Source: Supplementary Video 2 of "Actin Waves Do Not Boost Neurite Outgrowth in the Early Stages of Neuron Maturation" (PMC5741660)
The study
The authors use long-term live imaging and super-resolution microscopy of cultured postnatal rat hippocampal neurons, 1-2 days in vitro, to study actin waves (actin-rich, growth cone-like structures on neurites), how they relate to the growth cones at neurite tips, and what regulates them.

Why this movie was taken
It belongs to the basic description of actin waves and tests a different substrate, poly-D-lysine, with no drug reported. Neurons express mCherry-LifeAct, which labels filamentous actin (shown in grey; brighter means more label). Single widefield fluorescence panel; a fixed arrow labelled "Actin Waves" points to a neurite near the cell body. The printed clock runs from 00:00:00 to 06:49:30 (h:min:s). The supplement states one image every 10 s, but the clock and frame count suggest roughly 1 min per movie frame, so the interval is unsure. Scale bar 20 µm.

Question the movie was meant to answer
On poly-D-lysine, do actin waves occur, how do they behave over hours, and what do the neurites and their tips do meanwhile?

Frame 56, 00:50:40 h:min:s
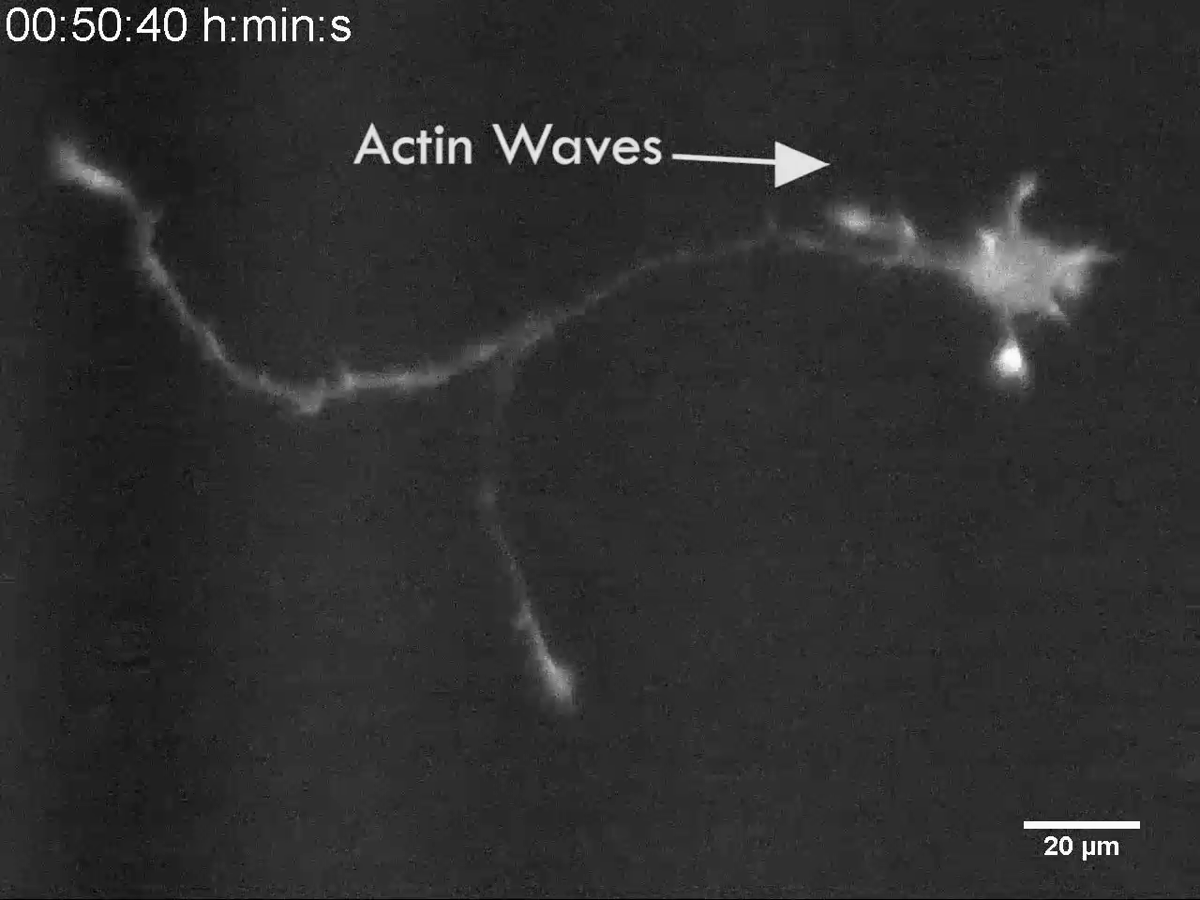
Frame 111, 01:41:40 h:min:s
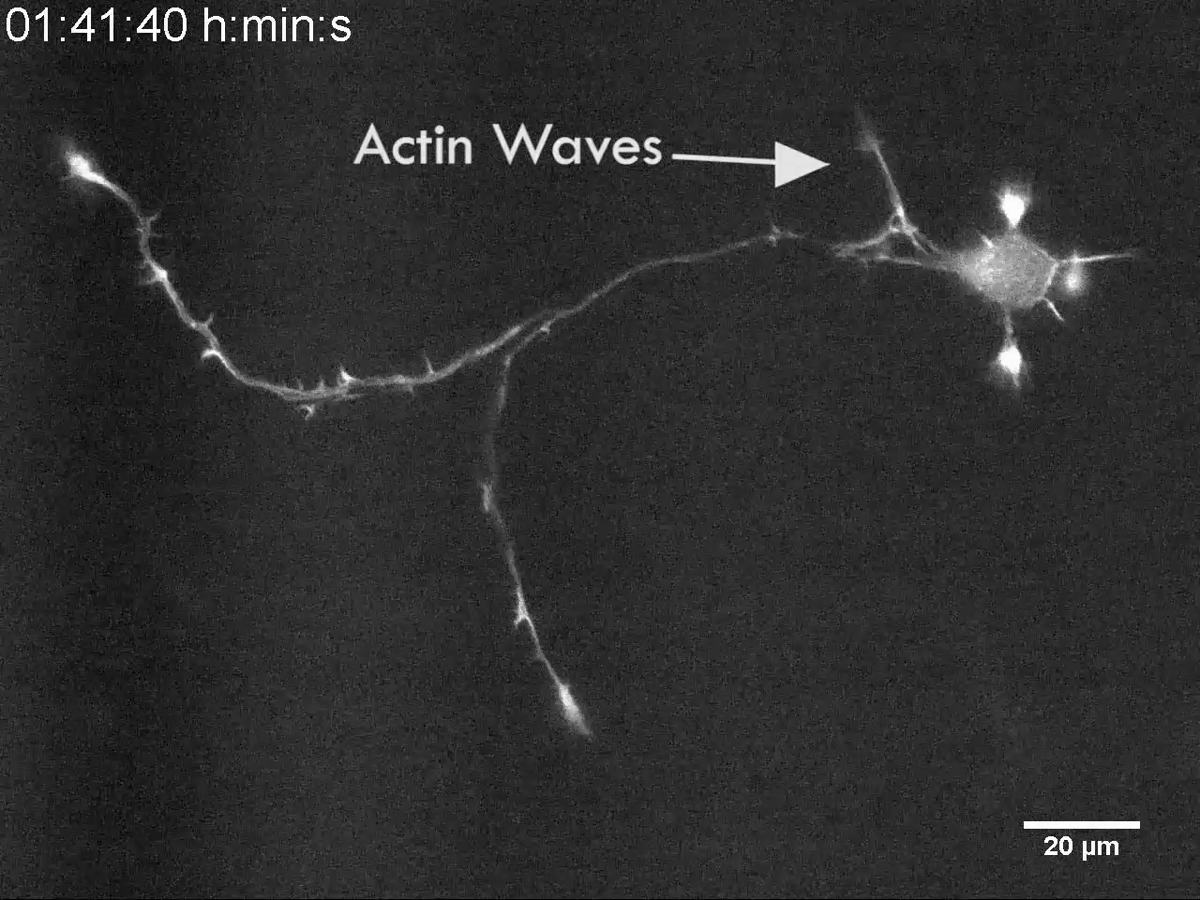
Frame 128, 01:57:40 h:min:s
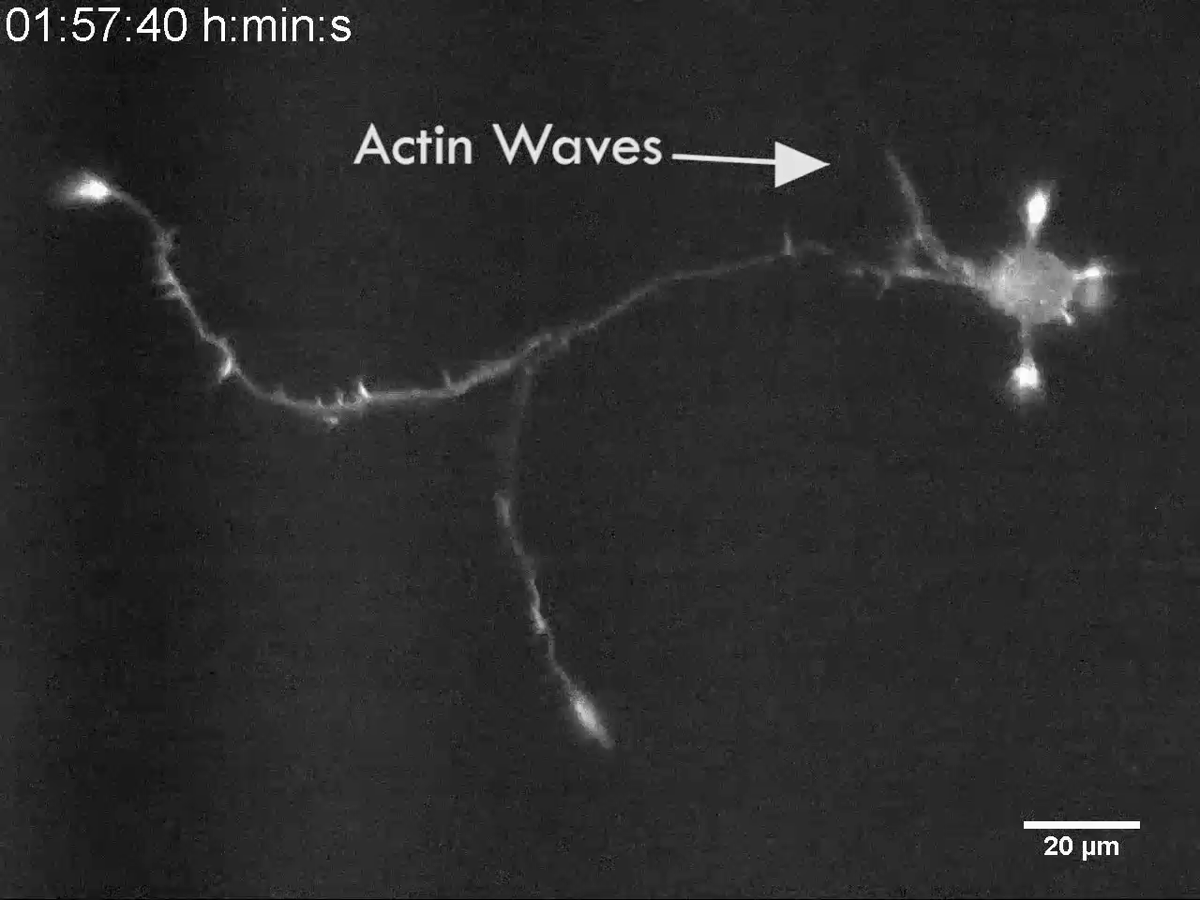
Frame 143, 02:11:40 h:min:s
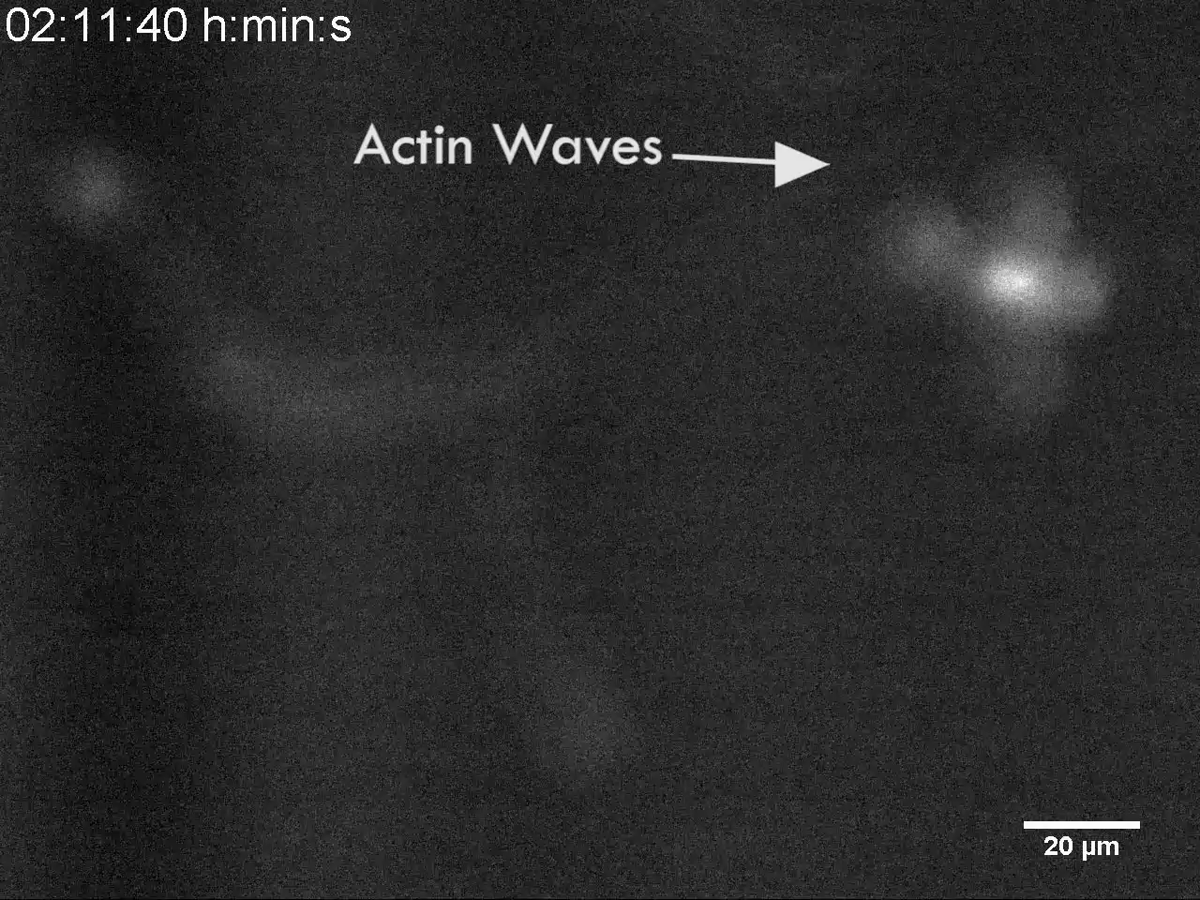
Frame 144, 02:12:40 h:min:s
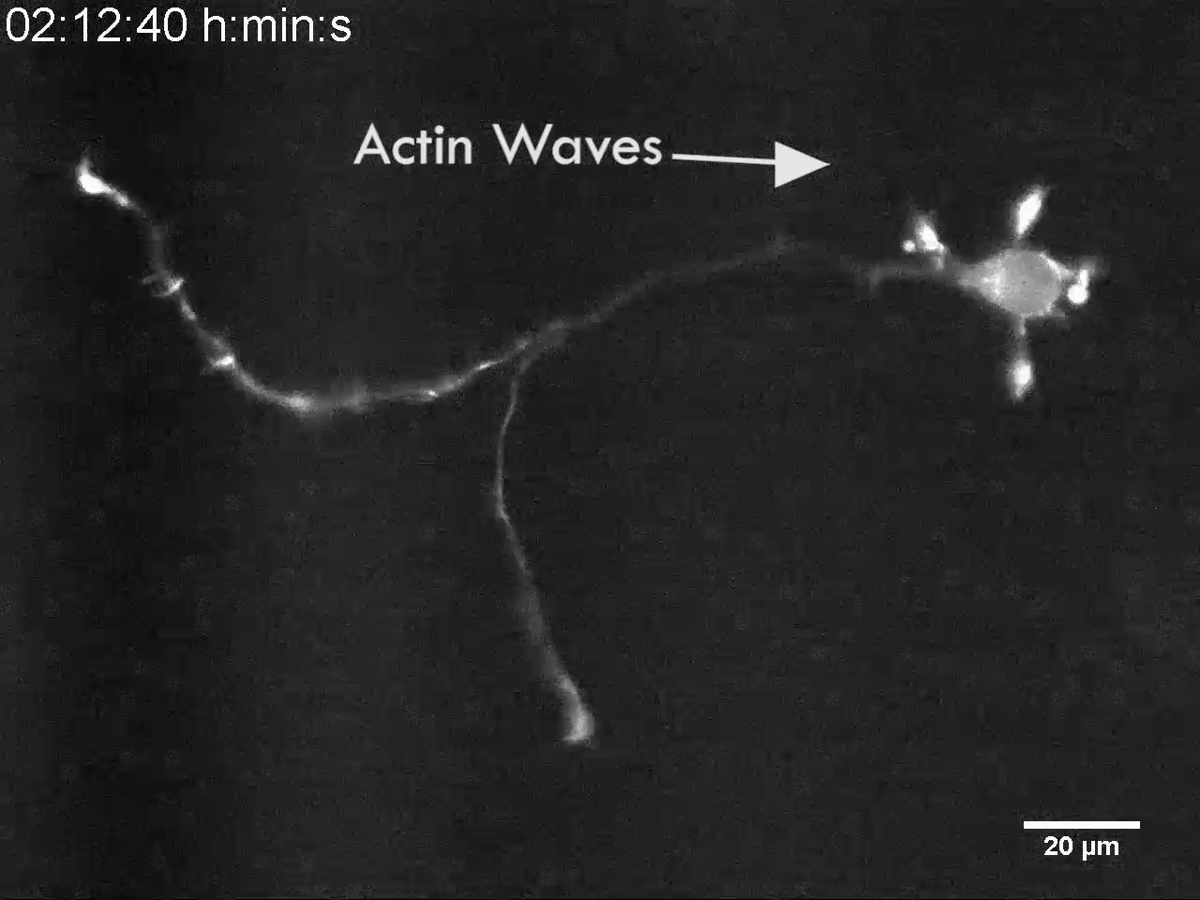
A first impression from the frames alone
The early 'waves' run on a separate strand from a delta-shaped junction, so they may be growth cones crawling along the cell's own neurite. Seen: after the first run a bright strand extends from the root beside, not within, the shaft (frame 76). The second patch trails a thread next to the shaft (frame 89). Frames 101-114 resolve a triangular, two-legged junction. In frame 1 the side process already looks double-stranded. Known: actin waves are described as growth cone-like structures moving along a neurite shaft. Inference: the structure may be a short forked neurite whose growth cone alternates between a free arm and an arm laid on the axon-like neurite. Some events counted as waves would then be self-fasciculating branches. The later run (frames 231-241) showed no obvious second strand, so both kinds may exist in one cell.

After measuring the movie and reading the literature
An 'actin wave' that was a neighbouring branch
In one young neuron, two of about four bright patches that look like waves moving along a neurite are better explained as the tip of a side arm that grows out beside the neurite, retracts and grows out again, while the others run on the neurite itself.

The test that would settle this, a membrane and tubulin label at the junction, cannot be run on this movie. What follows rests on actin label alone, in one cell.

Actin waves are growth cone-like patches said to travel on a neurite shaft. At the authors' arrow, a short side process stands on the root of the long neurite. The first reader proposed that the early waves there run on a separate strand.

For two runs the pixels mostly agree. In frames 50-67 a patch moves about 16 µm outward, 4-6 µm to one side of the shaft, and its track appears in the off-shaft kymograph but not on the shaft. Focus is drifting then. The decisive frames, 71-79, are sharp: a strand runs from the root beside a complete shaft, and its free tip draws back about 14 µm in about 6 min. A patch then grows out again and meets the shaft from frame 84.

I tested the gap between strand and shaft. In frames 71-80, 129 of 244 columns are as dark as background, against 14 of 212 for an on-shaft wave in the same cell. After frame 80 the test turns against separation: 36 of 250 columns in frames 81-95, and 1 of 92 at the triangular junction. So a separate strand is shown for the retraction, while the later triangle may be bridged by a web.

Two other events, near frames 160-170 and 231-241, stay on the shaft. Both kinds therefore occur here, about two of each.

The best explanation is a transient branch growing beside its own neurite (about 75%). A wide lamella with bright edges is the main rival. Adhesion and cause are untested, and the proposed alternation between two arms is not seen: both are extended at frames 86-96.

No second example appeared in five other movies, two of them too coarse to judge.

The paper does not mention the strand in the passages read. Figure 1D does not look like this process, and Supplementary Figure 3 pools neurites. Waves were tracked manually as distance from the soma, which would not separate the routes, but I cannot show that these runs were counted.

Axon zippering and growth cones moving along shafts are known; Flynn 2009 could not be opened. What remains is a modest caution about one cell.

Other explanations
1. Wave with a wide lamella whose edge bundles look like a second strand (about 16%). For: filled valleys in frames 81-95 and at the delta, web-like patches at 105-112. Against: background-dark gap and free retracting tip in 71-80, no patch on the shaft beneath. It may be right for the delta.
2. Long filopodium or retraction fibre left by a wave that ran ahead (about 7%). For: thin, very bright strand in 71-77. Against: its base is the side-process root, and a growth-cone-like tip re-extends along a similar route.
3. Defocus or projection artefact (about 2%). For: focus drifts in 53-70. Against: the 5 µm offset is already there at frames 50-52 with distal shaft width 1.4-1.8 µm, and in sharp frames 71-85.
4. Process of another cell: unlikely; none in view, and the strand retracts into this cell's root.

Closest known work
Nearest opened: PMC5478281 (axon zippering, eLife 2017; passages). Same: processes meeting side by side, triangular loops, and the cited usual view that a growth cone latches onto a shaft and moves along it. Differs: different axons of olfactory explants, no actin waves. Left as new: only that, in one cell, such an arm belonging to the same neuron can pass for an actin wave.
PMC4805541 (Winans 2016; passages): waves widen the shaft; no off-shaft branch in the passages found.
PMC5372798 (2017; passages): wave intervals per neurite; none found.
PMC13538037 (2026; passages): soma-initiated waves entering one neurite; none found.
PMC12457675 (2025; passages): waves and tips on nanoridges; none found.
PMC2845293 (Flynn 2009, waves and neurite branching by title): NOT opened, outside the collection; it could already contain this.

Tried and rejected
Drift, duplicates and saturation do not explain the strand. The first peak tracker locked onto the printed arrow; discarded and repeated with the arrow masked. Tip values with a gap of about 5 px (most of frames 84-106) sit on the mask edge and are not used; those for frames 58-70 stay at the root through defocus and are not used. The focus threshold in a check missed visible blur and is not used. My earlier statement that the delta has a dark interior failed the column test (1 of 92) and is withdrawn as a measured claim. The no-arm frames of the gap test mostly gave 0-3 qualifying columns; frames 114 and 118 still hold the arm remnant (1 of 17 dark) and frame 350 gave 2 of 2, too few to use. Strict alternation rejected. Figure 1D as a plot of this process rejected by eye only.

